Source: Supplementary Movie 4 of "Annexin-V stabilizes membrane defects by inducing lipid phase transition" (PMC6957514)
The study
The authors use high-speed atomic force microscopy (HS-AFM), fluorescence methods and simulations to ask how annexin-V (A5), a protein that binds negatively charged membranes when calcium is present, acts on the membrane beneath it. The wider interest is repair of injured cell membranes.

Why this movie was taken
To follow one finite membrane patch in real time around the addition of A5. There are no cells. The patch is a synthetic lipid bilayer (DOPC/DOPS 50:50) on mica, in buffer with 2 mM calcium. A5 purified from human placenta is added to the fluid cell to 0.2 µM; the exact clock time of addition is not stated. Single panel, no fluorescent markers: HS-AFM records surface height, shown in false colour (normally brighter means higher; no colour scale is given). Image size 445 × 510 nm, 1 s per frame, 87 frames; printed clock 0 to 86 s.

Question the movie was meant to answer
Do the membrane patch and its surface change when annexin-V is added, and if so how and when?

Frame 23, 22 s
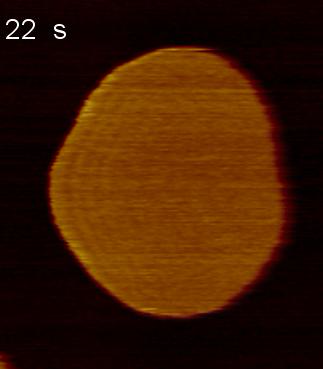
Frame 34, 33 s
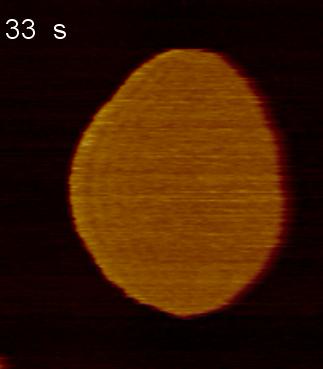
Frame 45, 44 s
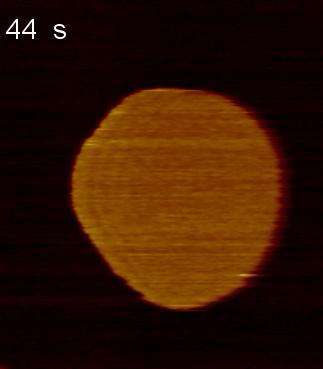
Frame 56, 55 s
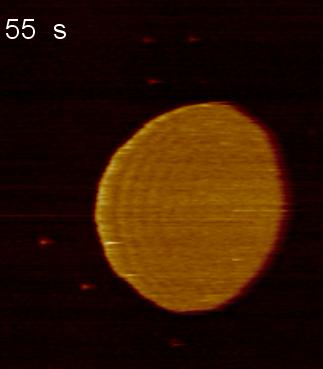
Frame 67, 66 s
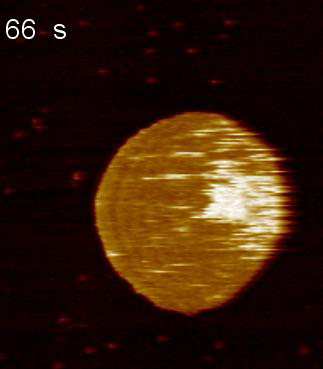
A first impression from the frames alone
The bilayer loses about 44% of its footprint before any A5 coat is visible. Seen: the patch holds at about 320 by 400 nm until the disturbance at 8-10 s. It then shrinks from about 13 s to 53 s while its surface stays almost featureless, and the first solid coat appears only at about 66 s. Known: calcium-bound A5 trimers can be too mobile to image before they crystallise. Inference: mobile A5 on phosphatidylserine condenses the lipids (closer packing, perhaps a fluid-to-ordered change), and the crystal then preserves an already shrunken membrane. Tip effects and lipid loss remain alternatives.

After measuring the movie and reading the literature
Membrane patch shrinks before annexin coat appears
In the one patch filmed, an artificial membrane lost about 45% of its area after annexin-V was added and before a solid protein coat was visible; the authors already report this, and because the patch did not thicken as it shrank, lost lipid fits better than tighter packing, though no movie tests that directly.

Two tests that the explanation needs are missing: a buffer-only injection and a lipid count on the same patch. Cause and mechanism are therefore untested, and everything rests on one patch in one movie.

What is seen is solid. The patch holds 104,000 nm2 before the disturbance, is 3% smaller at 13-16 s, 37% smaller at 45-48 s and 45% smaller from 56 s, then constant while the coat spreads. Three thresholds agree within two points. The surface is featureless to about 48 s; the solid coat comes at 64-66 s. Top and left edges retract; bottom and right hardly move.

It is not new. Fig. 3d plots this curve, and the paper gives the first reader's explanation: invisible, fast-moving A5 draws lipids together. It adds that the reason is unclear and that shedding cannot be excluded. A reviewer pressed that alternative.

A5 as trigger is likely but unproven. The loss follows addition and ends as aggregates appear; it is about 4.5-6 times faster than in the single A5-free patch of Movie 3; and all 14 plotted GUVs are smaller after A5. Against this, the Movie 3 patch also shrinks, by about 6% in 26 s, had no injection, and mica specks here are first counted only at 48 s, after most of the loss.

Condensation as the main cause is poorly supported. The authors' height stays at 3.15 nm through the loss and steps up only at 49 s; the movie's brightness does the same, apart from a small rise after the dim frames at 13-16 s. Area times height ends at about 0.6, so about 40% of the lipid seems to have gone (inference). Pure condensation would need a bilayer of about 5.7 nm; the simulation reaches about 15%. In favour of condensation, GUV order and diameter do change together at the second addition, yet across GUVs they show no evident relation. Movie 5 shows no re-expansion when the coat leaves, a weak test.

Roll-up, the known ANXA5 response (PMC6037701), would leave tall rims; none is seen. Where the lipid goes cannot be told.

Verdict: confirmed, already in the source paper; only the area-times-height argument is left over, and it supports the alternative the authors concede.

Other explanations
(a) Condensation by mobile A5 (authors and first reader). For: GP 0.01 to 0.17, lipid diffusion down to about 15% under a lattice; 14 of 14 plotted GUVs smaller. Against: no thickening during the loss; amount too large; Supplementary Fig. 3c shows no evident relation between GP change and diameter ratio (by eye); in Fig. 5g the GP step at 395 s comes without a diameter drop, though diameter does fall slightly near the first addition and strongly, together with GP, at the second, which favours condensation. As sole cause 0.12; as a minor part 0.6. (b) Injection, tip or drift loss without A5. For: no buffer-only injection in the movies or in passages read; mica specks are first counted at 48 s, after most of the loss; the Movie 3 patch also shrinks slowly (about 6% in 26 s). Against: the loss is about 4.5-6 times faster here, runs fastest at 28-44 s, well after the disturbance, and stops while scanning continues. 0.25. (c) Edge roll-up or folding, known for ANXA5. Against: no tall rim; pixels above 1.6x core are 0.05-0.34% of the patch at 13-47 s versus 0.03-0.21% before. The range is slightly higher, not a roll. 0.03. (d) Scanner rescaling or drift: area flat before and after, opposite edges unequal. 0.03.

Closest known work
Nearest: PMC6957514 (source, opened): same movie, area curve, mechanism and main alternative. Left over as new: only the area-times-height budget, not found in the parts read. PMC6037701 (opened, passages): ANXA5 rolls PS-containing patches from free edges; same edge-led area loss, but on double supported patches with large rolls, absent here. PMC5696365 (opened, passages): ANXA4 rolls, ANXA6 folds and shrinks supported islands; other annexins, visible folds. PMC9778525 (opened, passages): HS-AFM of A5 crystals on PS bilayers; no patch shrinkage in the passages read. PMC6255864 (abstract only): annexin-V kinetics by HS-AFM height spectroscopy. PMC12735085 (abstract only): Pep-1 peptide erodes edges of POPC patches.

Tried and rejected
Bright-rim search for rolls: none. Single constant edge-erosion speed: no, it varies 0.6-1.4 nm/s during 13-52 s. Threshold artefact: rejected (43-45%). Movie 5 re-expansion test: the inner outline falls (48,400 to 45,000 nm2) as the coat goes from 39,800 to 0 with a gap of about 21 nm still open; no expansion, but weak because mobile A5 remains, the coat broadens the outline and the surroundings confine it. Thresholding that patch failed because it merges with new membrane. Corner object: fades from 11 to 40 s but is cut by the frame, nothing concluded. Labels in error, not used: the 'core' and 'bg' columns printed in a check and the 'specks' line in a check (which is the corner object). First call failed on an import.

